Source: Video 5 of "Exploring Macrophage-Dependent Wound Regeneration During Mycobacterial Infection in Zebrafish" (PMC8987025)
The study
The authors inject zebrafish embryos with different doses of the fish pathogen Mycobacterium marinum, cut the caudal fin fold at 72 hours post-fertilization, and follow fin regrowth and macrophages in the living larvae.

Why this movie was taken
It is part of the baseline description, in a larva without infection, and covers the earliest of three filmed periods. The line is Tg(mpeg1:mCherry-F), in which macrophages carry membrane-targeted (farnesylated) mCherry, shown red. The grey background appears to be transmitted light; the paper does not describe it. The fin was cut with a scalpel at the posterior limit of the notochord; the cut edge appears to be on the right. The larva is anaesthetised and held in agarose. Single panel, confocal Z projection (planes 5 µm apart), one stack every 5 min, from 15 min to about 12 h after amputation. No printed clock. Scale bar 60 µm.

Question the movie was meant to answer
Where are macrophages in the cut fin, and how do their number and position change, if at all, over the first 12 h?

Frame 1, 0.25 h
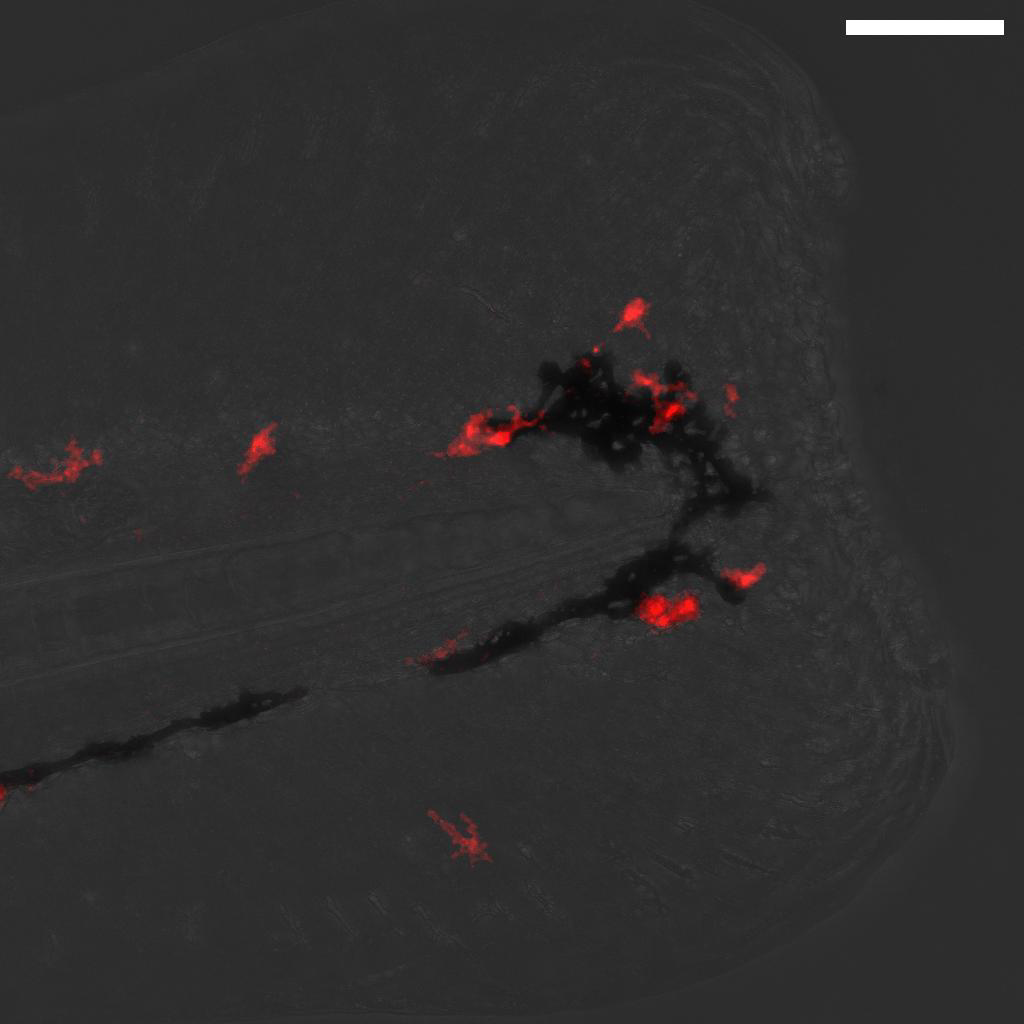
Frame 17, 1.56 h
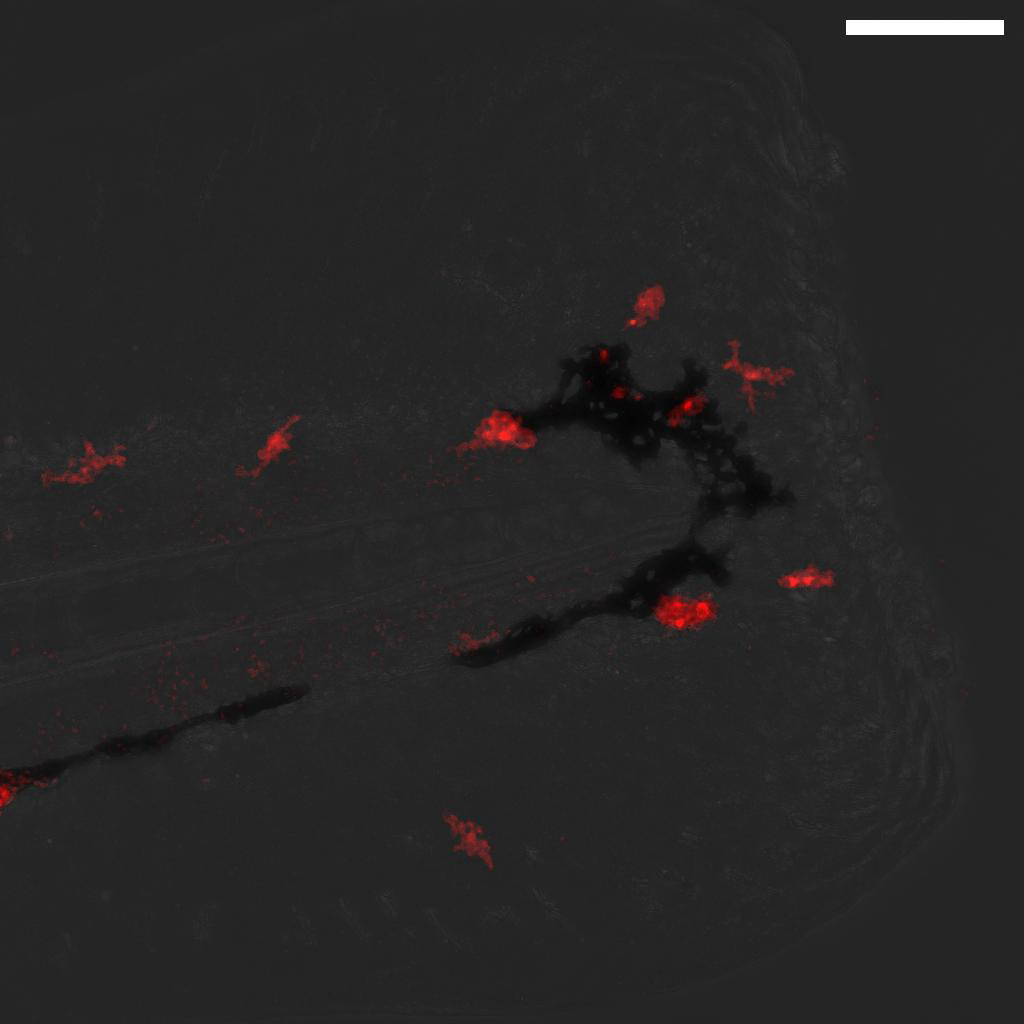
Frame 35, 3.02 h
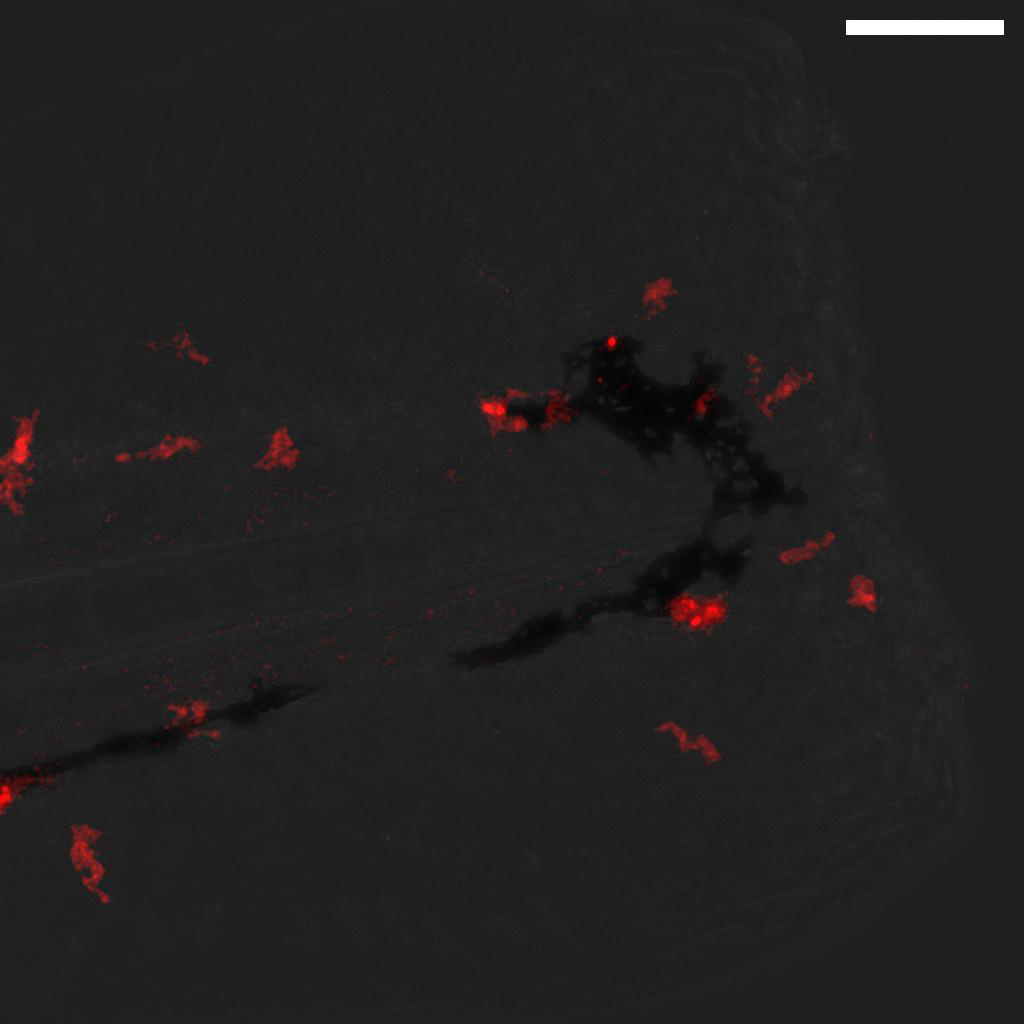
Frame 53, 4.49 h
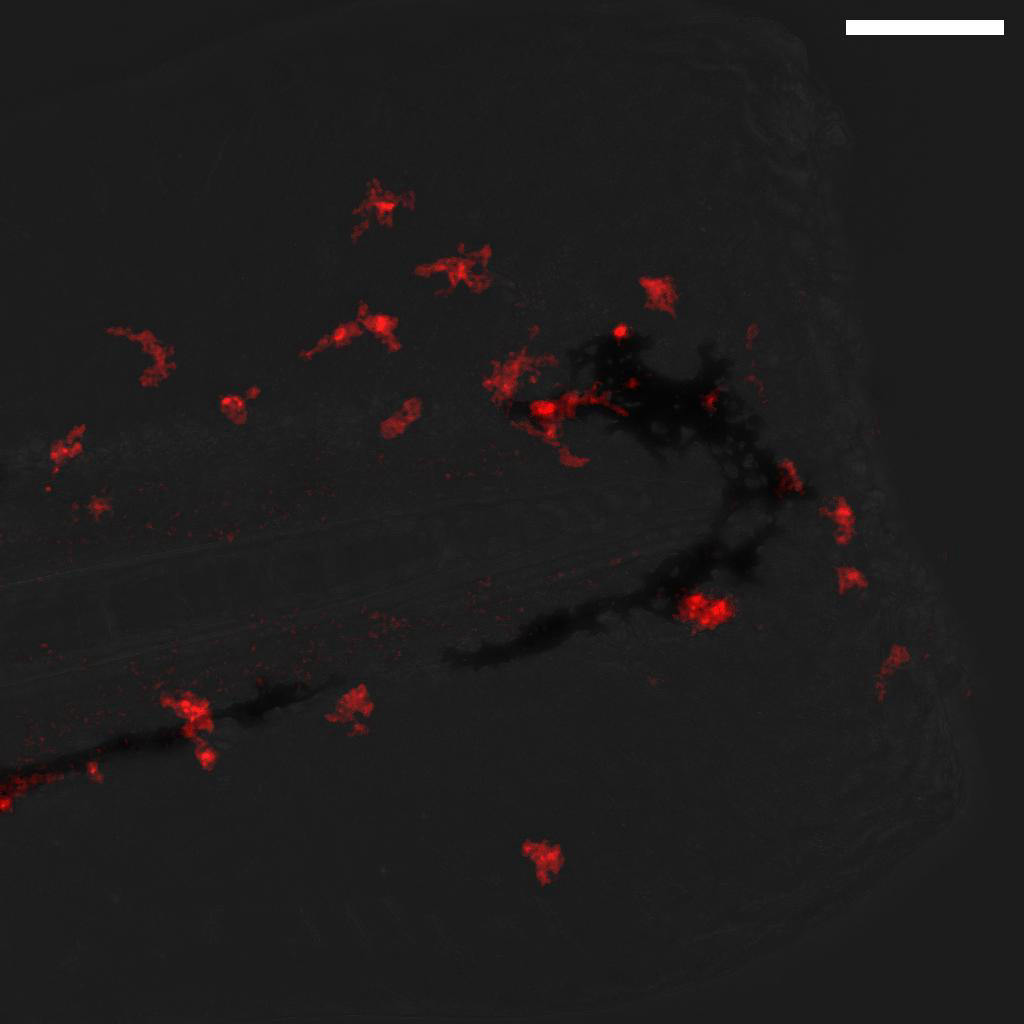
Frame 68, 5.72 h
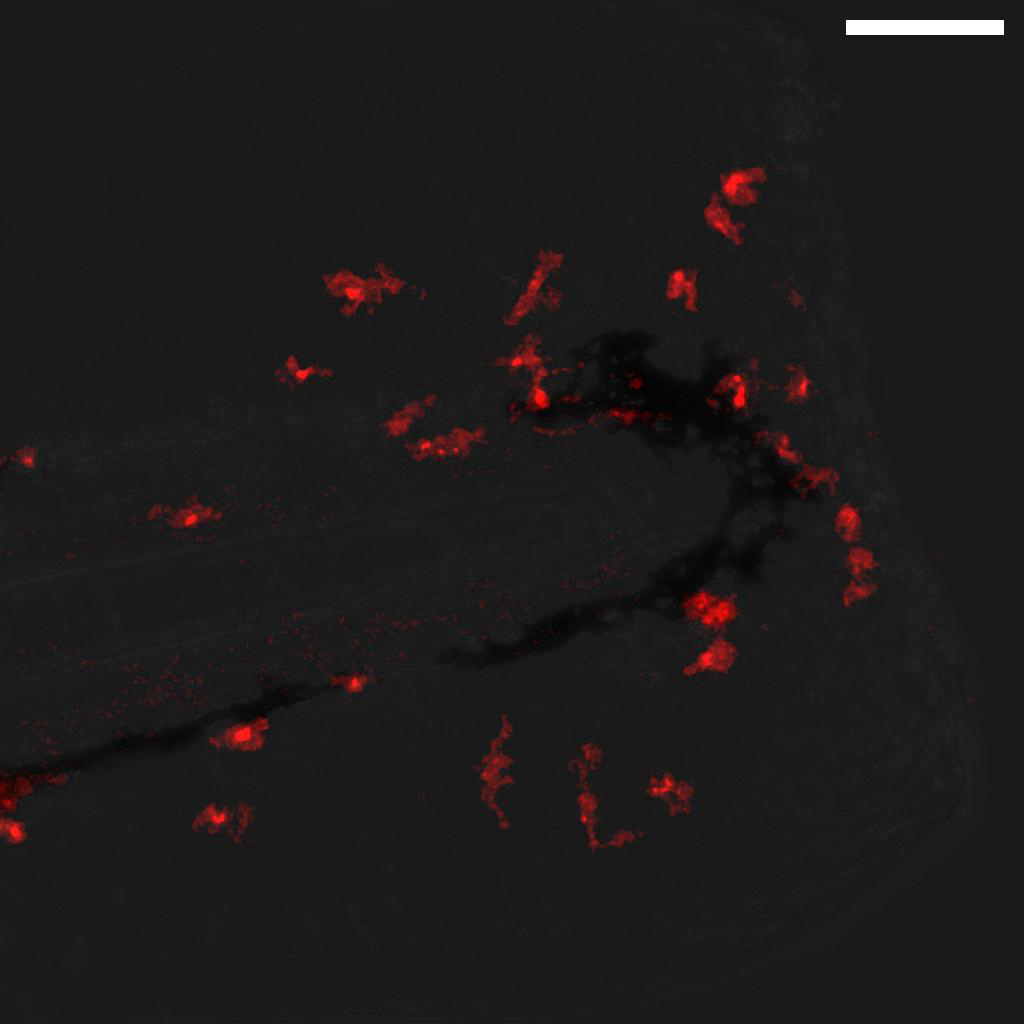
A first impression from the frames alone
The notochord tip moves toward a nearly stationary wound margin, shortening the stump and carrying macrophages into the near-wound zone. Seen: the tailward melanophore tip moves about 25 µm while the margin hardly moves, so the strip between them falls from roughly 45-50 µm to roughly 25 µm. The gap in the ventral melanophore stripe also narrows, from about 45 to about 15-25 µm by eye. Pigment also appears at the headward edge of the dorsal trunk late on. The shift therefore involves the trunk and is not purely rigid. Inference: the causes could be notochord or trunk extension once the fin no longer resists, contraction of the fin fold, growth, melanophore spreading (for the gap) or relaxation in the agarose. Part of the rise in macrophages within 50 µm of the cut must then be passive, because cells riding on the melanophores cross that line without crawling.

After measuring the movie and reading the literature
Trunk slides tailward within the cut fin
In one zebrafish larva filmed for 12 hours after its fin was cut, the end of the trunk moved about 27 micrometres toward the cut while the fin and cut edge moved much less, which can account for a minority of the macrophage build-up near the wound; whether the wound causes the movement is untested.

Not tested, and not testable here: whether the wound causes this, since no uncut larva was filmed. 

When the fin fold of a zebrafish larva is cut just behind the notochord, macrophages gather along the cut. The first reader saw that the pigmented notochord tip also moves toward the cut. In this one larva that is real. Over 12 h the pigment tip advances about 35 µm and the margin about 10 µm, so the strip between them shrinks from 39 to 13 µm. 

It is not only pigment. Notochord septa and sheath move 27 µm far headward and 29 µm at the tip. By frame 61, 10 of 10 trunk landmarks had moved 12-16 µm, and all 13 fin landmarks had moved less (-3 to 9 µm). The trunk thus advances nearly as a block and slides within the fin, which also fans outward. Late fin tracks are poor, and the two methods disagree on the dorsal fin, so only the order, trunk ahead of fin, is firm. 

Movie 6 (5-17 h) repeats it: trunk +14 µm, fin +2 to +4, margin unmoved, trunk faster in 23 of 24 comparisons. Movie 7 (18-30 h) is weak, with 18 of 24 and fin and margin moving along. 

The narrowing ventral pigment gap is mainly melanophore spreading, since its edges move differently from the tissue beneath. 

The macrophage inference is partly right. Red area within 50 µm of the cut rises from 80 to about 3,620 µm2. Cells already near enough at the start could supply about 12-17% of the rise. But later arrivals may be carried too: measured from a line fixed to trunk tissue, the late area is 2,330 µm2, so up to about 36% of the rise lies in tissue that the shift brought in. This applies the trunk's shift to the whole width and is an upper figure. Active recruitment still makes up most of the rise. 

What pushes the trunk lies outside the frame. Ordinary axial growth or straightening is the simplest account. Slip in the gel and recovery from wound-induced contraction remain open. Romero et al. found 4.4% shortening after a cut through the notochord; Mateus et al. saw radial fin movement even in uncut larvae. 

The source paper does not mention the shift in the passages read, and the figures opened do not plot it. The practical caution is that a margin-fixed counting zone, and area measured from the notochord, use references that move relative to each other by about 20 µm in 12 h. Whether this alters any group comparison is untested. I rate it a sound measurement of a probably ordinary process.

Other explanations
(a) Recovery from wound-induced shortening. About 20%. For: fast early phase, little relative motion at 18-30 h; Romero et al. measured 4.4% trunk contraction by 2 h after tail excision. Against: their cut went through the notochord; movement here is tailward from the first frame, during the window in which their tails had shortened. Untested: no pre-cut frame. 
(b) Whole-larva slip in agarose with the fin or distal edge held by the gel. About 20%. For: near-rigid shaft, no usable fiducial in the gel. Against: the same trunk-fin difference in Movie 6. Not excluded. 
(c) Local notochord elongation within the field: under 5% as the main cause; 2-4 µm of stretch at most. 
(d) Fin-fold contraction pulling margin and tip together: under 5%; margin does not retreat headward and the fin fans outward. 
(e) Pigment spreading alone: rejected for the tip (non-pigment features move equally), accepted for the gap and part of the tip advance. 
(f) Rigid stage drift: rejected as a full account; a common drift of up to about 10 µm cannot be ruled out, since margin and fin also move tailward.

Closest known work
Nearest: PMC3527495 (Mateus 2012, opened by passages): velocity fields in cut and uncut fin folds show radial, distal epidermal movement, faster after a cut; contraction in the first hour. Same: outward fin movement. Left as new: the trunk moving ahead of the fin and narrowing the strip behind the cut, and what that does to macrophage counts in a margin-fixed zone. 
PMC6167316 (Romero 2018, opened by passages): trunk contracts 4.4% by 2 h after excision through the notochord. Differs: injury type, opposite direction; no re-extension in passages read. 
PMC6602581 (Miskolci 2019, opened by passages): regrowth measured distal to the notochord, wound-edge boxes; no trunk shift in passages read. 
Not opened, abstract openings only: PMC8327291 (notochord expansion elongates the embryo axis); PMC11487088 (tissue contraction in brain wounds).

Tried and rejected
My own first macrophage bound of 12% was too narrow, as it left out later arrivals; the tissue-fixed line gives up to about 36%. Also rejected: pigment-only shift; local notochord stretch as main cause; ventral gap as tissue shortening; rigid stage drift as full account. A first dense tracking run returned nothing and was replaced. Many long point tracks were lost under macrophages or dim codec blocks. The margin detector was unreliable away from the notochord level. Not run: injected-shift test of the tracker, row-by-row material line, uncut control (no data).

